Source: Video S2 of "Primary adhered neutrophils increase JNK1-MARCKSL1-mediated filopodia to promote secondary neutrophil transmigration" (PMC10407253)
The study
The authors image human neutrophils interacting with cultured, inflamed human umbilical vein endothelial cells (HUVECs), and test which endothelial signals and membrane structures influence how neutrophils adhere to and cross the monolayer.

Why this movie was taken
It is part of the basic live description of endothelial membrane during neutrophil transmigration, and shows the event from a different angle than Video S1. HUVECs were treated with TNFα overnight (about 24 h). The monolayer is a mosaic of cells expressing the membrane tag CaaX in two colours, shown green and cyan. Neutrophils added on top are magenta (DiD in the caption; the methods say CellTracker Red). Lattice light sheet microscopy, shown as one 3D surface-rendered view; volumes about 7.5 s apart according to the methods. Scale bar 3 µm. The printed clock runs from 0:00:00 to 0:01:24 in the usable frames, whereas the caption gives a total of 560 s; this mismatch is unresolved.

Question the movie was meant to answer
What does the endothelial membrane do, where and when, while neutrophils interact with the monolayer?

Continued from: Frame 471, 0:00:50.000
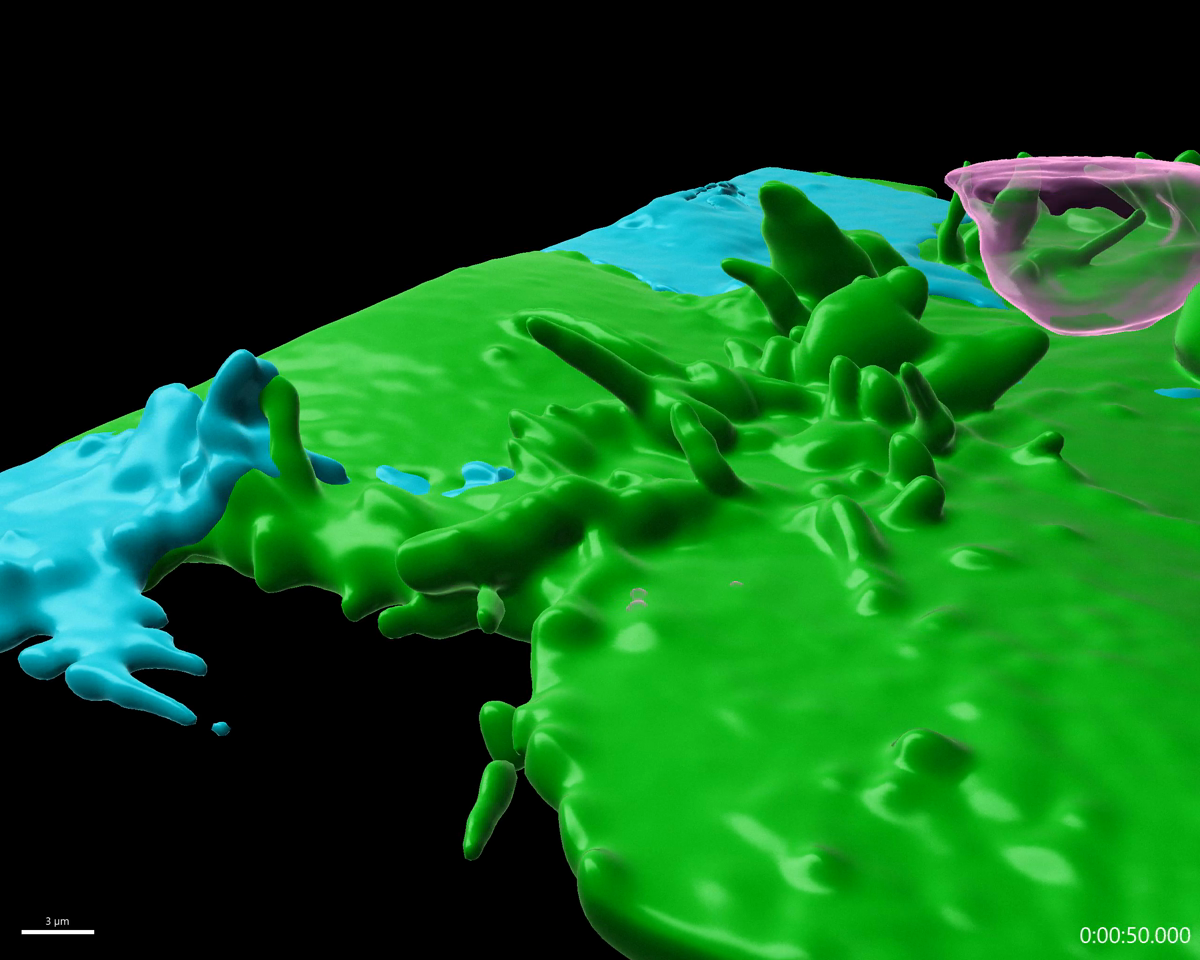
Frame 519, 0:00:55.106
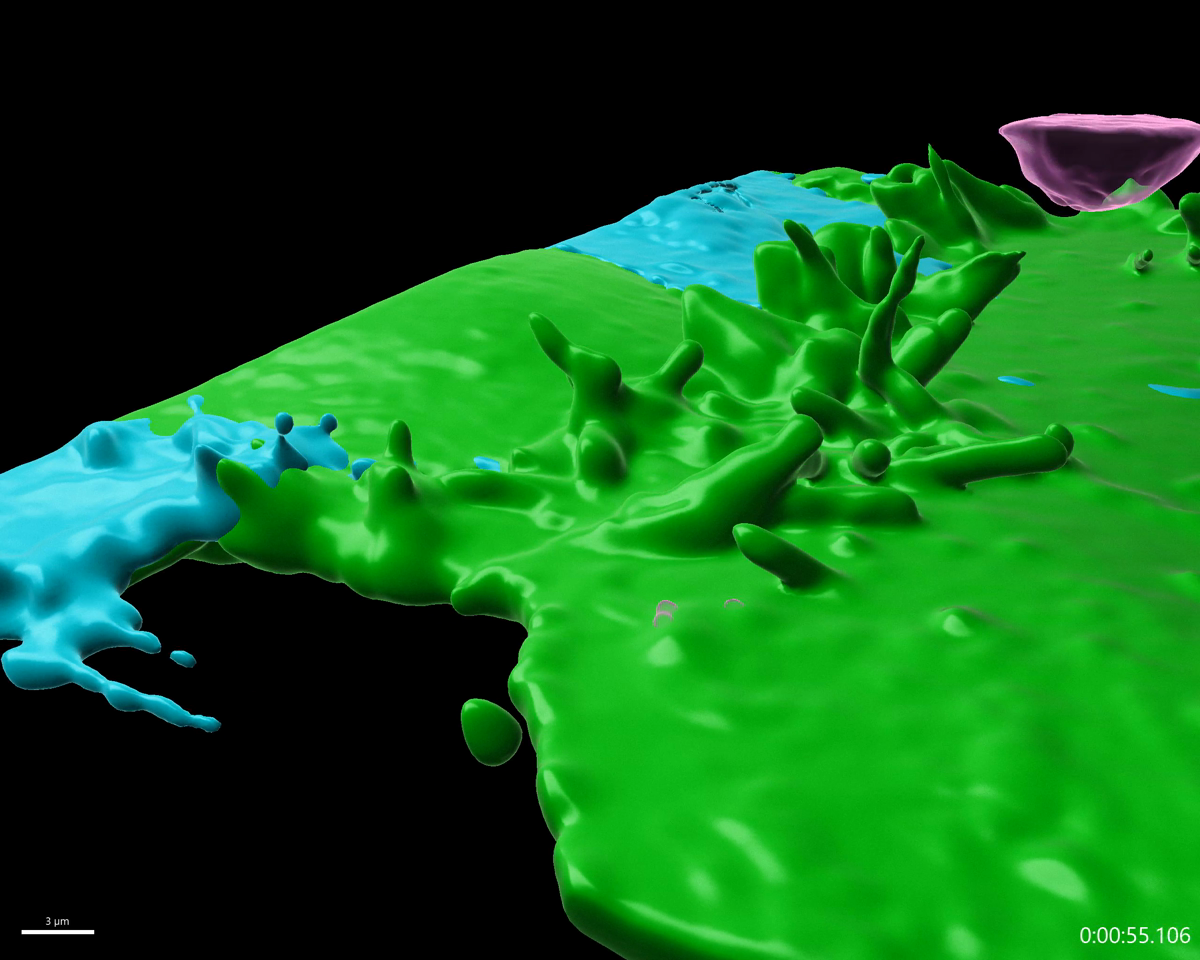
The endothelial cell is pulling its edge ruffle back from the notch instead of using it to close the gap. The ridge along the margin lifts into a tall sheet, curls inward, narrows to a spike, then settles as a long fold pointing away from the junction. This takes roughly 30 s on the stretched clock and resembles a dorsal ruffle folding back, probably carried by actin turnover; the margin left behind is smoother and the gap remains.

The cell's 4 µm rod joins the edge and then disappears, with a short knob briefly left on the margin, as expected of a process on a thin unrendered tether. The small rounded body beside it is a different structure that already lay off the edge, and it stays there. The neighbour's fragment also rejoined its process, which then thinned and lengthened, while its tall processes at the contact shrank to slender knobbed ones.

The neutrophil pauses only briefly. Its rounded underside otherwise keeps withdrawing toward the flat cut made by the imaged volume, and its visible depth nearly halves. That fits a cell lifting off or drifting out better than firm adhesion, although distance also shrinks it. Broad endothelial folds rise beside it late, but the older cluster also keeps rebuilding with no neutrophil visible on it, so contact need not be the cause.

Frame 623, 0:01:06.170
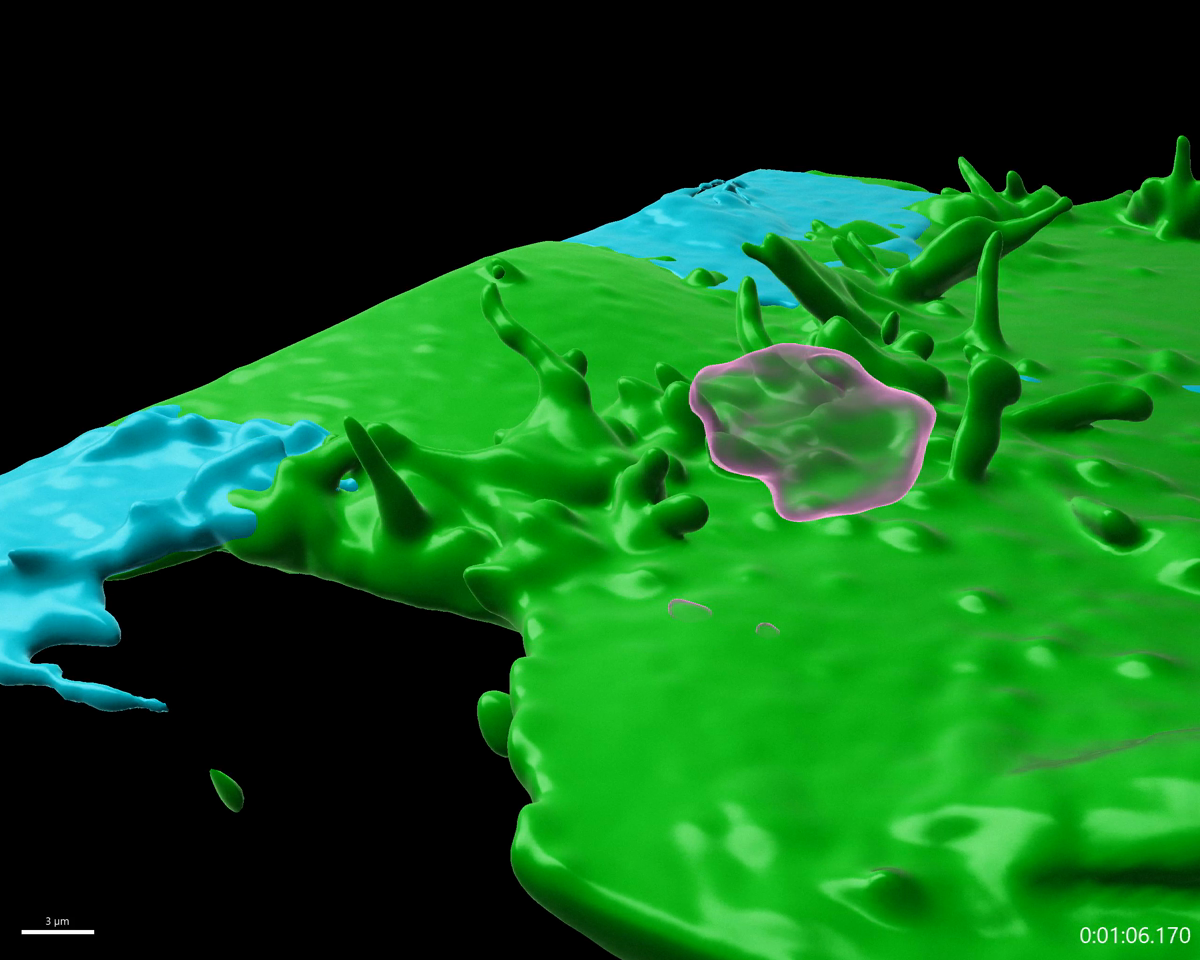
The endothelium builds and dismantles a cup-like sheet with no neutrophil visible on it, so a cup shape here is not by itself evidence of leukocyte docking. The distant neutrophil shrinks to a shallow cap with clear space between it and the endothelium, then vanishes, so it probably lifted off or drifted out rather than crossing. In the cluster, a low wall then rises into a concave sheet roughly 8 µm tall, splits and becomes spikes and leaning fingers, all in about 50 s on the stretched clock, as expected of an actin-driven dorsal ruffle. Tall fingers erupt beside the notch arm and subside just as fast.

A neutrophil about 10 µm across then appears on smooth membrane beside the notch, where nothing stood one volume earlier, and one volume later is on the cluster. Arrival from the fluid above is likelier than emergence from below, and a shift of over 10 µm in about 7 s means drift or rolling. Fingers stand around it without enclosing it, and they predate it.

The gap stays open. The neighbour's process breaks into beads and becomes continuous again, as an unrendered tether would. The rounded body stays beside the endothelial edge. Smooth membrane on the far side of the notch from the neighbour also folds into a broad furrow, cause unknown.

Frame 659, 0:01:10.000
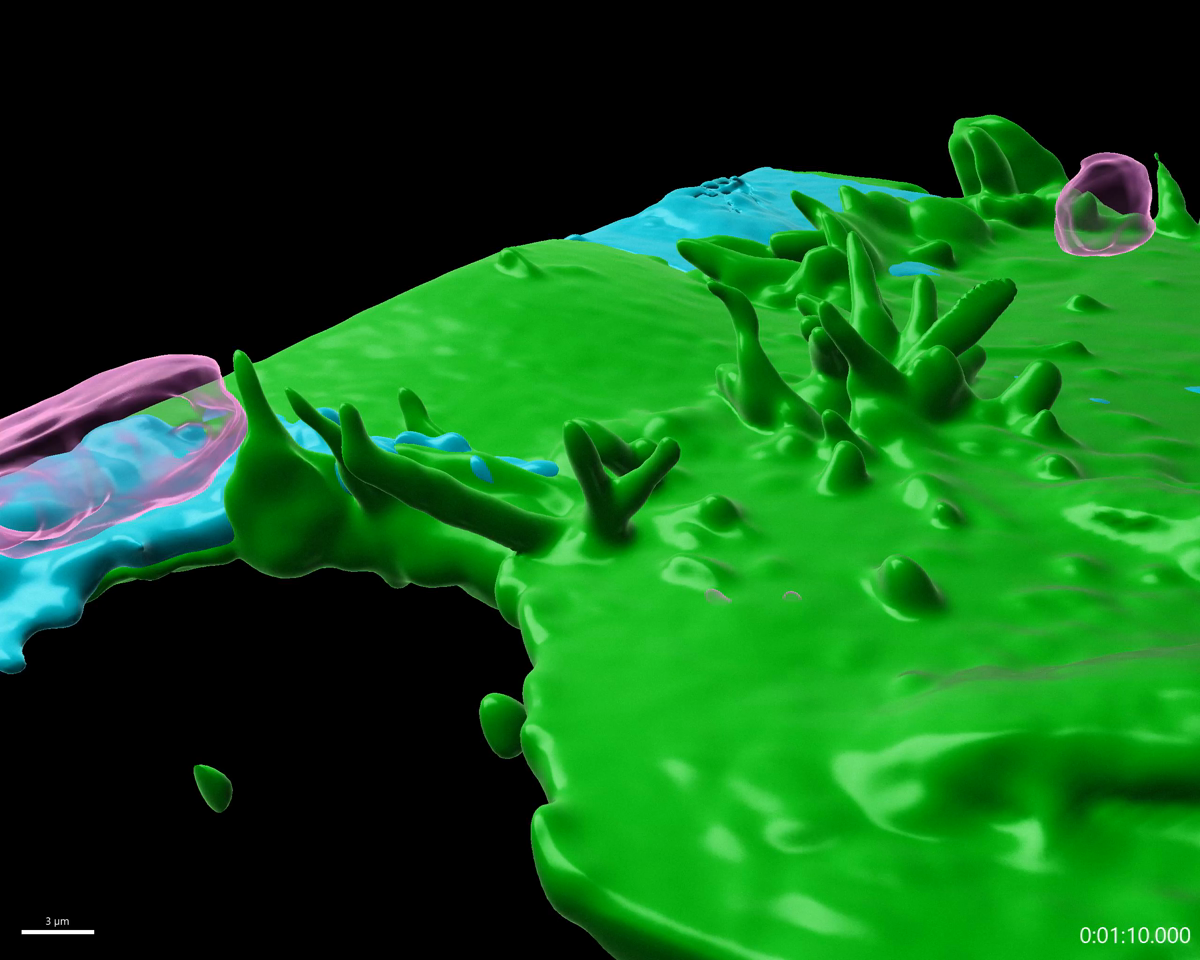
Two neutrophils again share the monolayer: one leaves the finger cluster while another appears over the neighbour and the notch. As at 0:43, when two cells were also in view together, separate arrivals explain the sudden appearances better than one cell re-emerging. The newcomer first spans part of the gap as a creased, perforated body, then draws back and becomes smoother and elongated on the neighbour, all within about 15 stretched seconds. It may have probed the gap, but crossing is not shown. The first cell meanwhile recedes along the same course as the earlier drifting neutrophils.

The neighbour's thin process shortens before this arrival and is gone afterward. The endothelial arm swells into a rounded knob with a tall finger beside the newcomer's end, perhaps responding to contact, though it was already raising fingers. Neighbour-labelled patches now extend along the arm, suggesting overlap; the gap stays open.

As the first neutrophil departs, the cluster's mound becomes a crown of upright fingers, probably by actin-driven extension. A distant sheet rose before that cell reached it, so direct contact did not start it.

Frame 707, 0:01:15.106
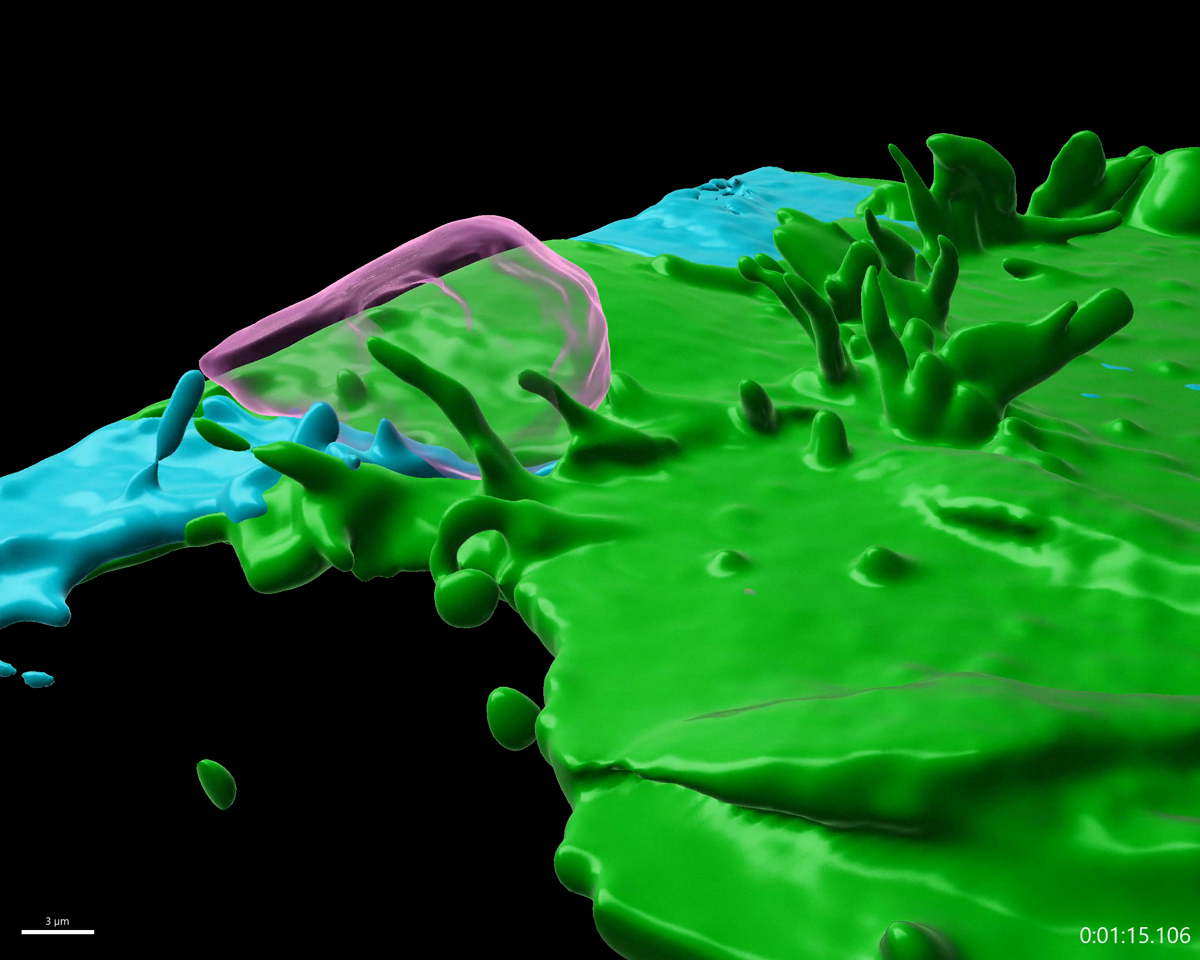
The neutrophil crawls from the neighbour across the cell-cell contact onto the other endothelial cell, then stops over this junction. Its creased front advances about 15 µm in several steps and then stalls, while its rear is drawn in mainly afterward. That order, over roughly 35 stretched seconds, fits fast adhesive crawling with forward protrusion and rear contraction better than drift. At the end neighbour-tagged membrane shows within the outline of its stalled base, so it may be searching the contact for an exit; an opening is not yet evident and the cell is still above the monolayer.

The endothelium remodels beside its path. The arm's swollen knob persists at first, then splits into spikes and folds as the neutrophil passes, so it was transient. The neighbour grows a finger beside the retreating cell, which becomes a thin-stalked rod. Other fingers show through the neutrophil's outline without enclosing it. Contact may stimulate these, but the neutrophil-free cluster also reorganises.

At the notch margin, a new process curls into a loop, yet the gap stays open. The distant furrow sharpens into a crease reaching the edge, possibly from contraction. The other neutrophil leaves view.

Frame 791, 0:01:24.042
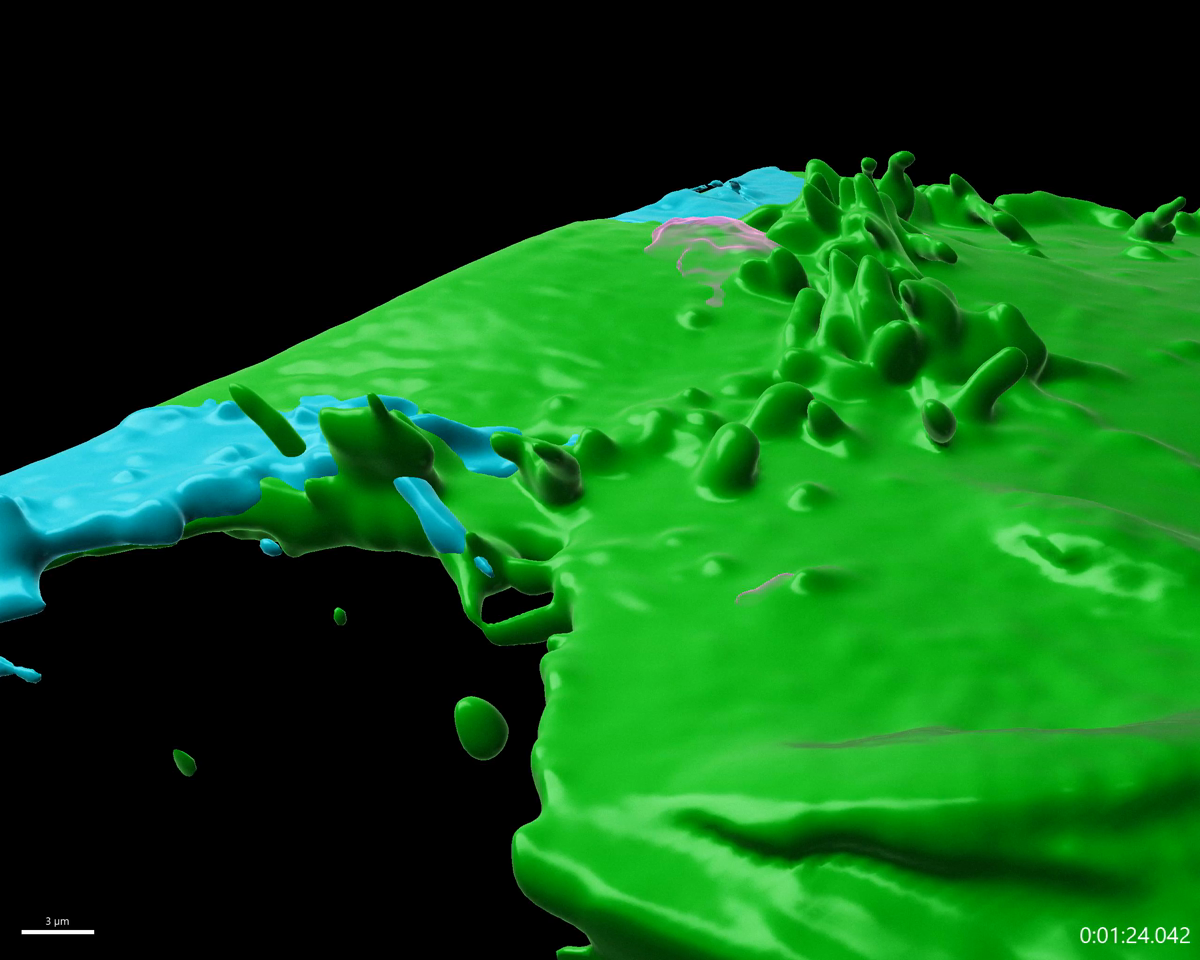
The neutrophil now squeezes through the cell-cell contact where it had stalled and under the endothelium. An opening with an arched endothelial rim appears at its base, exposing the neighbour's membrane within. The exposed body then narrows to a neck there, while neutrophil contours spread flush with the endothelium beyond. The upper body is soon gone and the contours move toward the finger cluster, fitting a flattened cell crawling underneath. This takes roughly 30 s on the stretched clock. The route is probably paracellular, with one cell forming much of the visible rim; in other work neutrophils likewise cross a junction beneath the protruding membrane of one of the two cells and continue under it (PMC8437435).

The endothelium closes the opening within about 10 stretched seconds of the neck stage, leaving overlapping sheets, a neighbour-labelled sliver and perforated strands. Elastic recoil and actin-driven lamellae could both contribute. Fingers flank the opening without forming a full cup. The larger notch stays open, so it was not the passage. The earlier arch was also followed by flush neutrophil contours and lay within a few micrometres of this site relative to the notch, so it now looks like the same kind of portal. The cluster breaks into shorter, denser protrusions as the cell approaches below, but causation is unproven.

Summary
TNFα-activated endothelium normally captures neutrophils and lets them cross, mostly at cell-cell contacts. Here its membrane was restless throughout: fingers, folds and sheets up to about 8 µm tall rose and collapsed within tens of real seconds, probably through actin turnover, which was not labelled. Each clock second is one imaged volume, so real intervals are about 6.7 s (caption) to 7.5 s (methods).

A first neutrophil probed beside the junctional notch (0:00–0:09) and vanished from above as an arch rose within its outline (0:11–0:13), leaving contours flush with the endothelium (0:13–0:16): probably a crossing. Other neutrophils then arrived abruptly near the notch (0:17, 0:43, 1:05) and drifted over the cluster along similar paths, up to 10–14 µm per volume, too fast for crawling. Two were in view together at 0:43–0:47. One probably lifted off or drifted out (0:50–0:57). With no neutrophil visible on them, finger clusters kept rebuilding (0:26–0:39, 0:55), and the two endothelial cells repeatedly extended and withdrew processes across the notch.

The best-supported crossing came last. A neutrophil crawled to the contact and stalled (1:15), narrowed at an arched opening and flattened beneath the endothelium, which closed over the site by 1:20–1:24. The larger notch stayed open.

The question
The movie answers this partly. Endothelial membrane continually raises fingers and sheets, clustered near the contact between cells, and these often flank neutrophils (0:00, 1:06). It forms an arched rim at the late crossing site and reseals it within about 10 stretched seconds of the neck stage (1:18–1:20). An earlier arch followed the same sequence (0:11–0:13). No complete cup around a neutrophil was seen. Large sheets also form without one on top (0:36, 1:00), so contact is not needed to sustain them. This movie has no neutrophil-free baseline, but in other work HUVECs make apical protrusions before any leukocyte contact and TNFα increases them (PMC4701507, PMC8437435). Whether protrusions guide, hold or merely accompany crossing cannot be decided here without perturbation; in other work Rac1-driven junctional protrusions promote crossing beneath the protruding cell (PMC8437435).

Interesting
1. Ruffling recurs in one cluster near the contact, whether or not a neutrophil is on top. This could be a persistent actin-signalling hotspot, or a response to earlier contact or a cell below. Recurrence is clear, cause uncertain. Test: image LifeAct and a Rac1 sensor with and without TNFα and neutrophils, then inhibit Rac1 or Arp2/3.

2. The two probable crossings, over 400 real seconds apart, use arches within a few micrometres of each other relative to the notch, while the wider notch stays open. Local junction or adhesion signals may matter more than gap size, and later neutrophils elsewhere reuse an exit site (PMC8437435). Moderate confidence for the shared site, low for a rule; the notch may hold unrendered membrane. Test: map many crossings against VE-cadherin, PECAM-1 and ICAM-1, using raw cross-sections.

3. After crossing, neutrophil contours move under the endothelium toward the cluster, which becomes shorter and denser (1:24). The cell below may push up or signal to the membrane, or the timing may be coincidental. Moderate confidence in movement below, low in causation. Test: track neutrophils in z against ruffle rate, and compare inert beads placed beneath the monolayer.

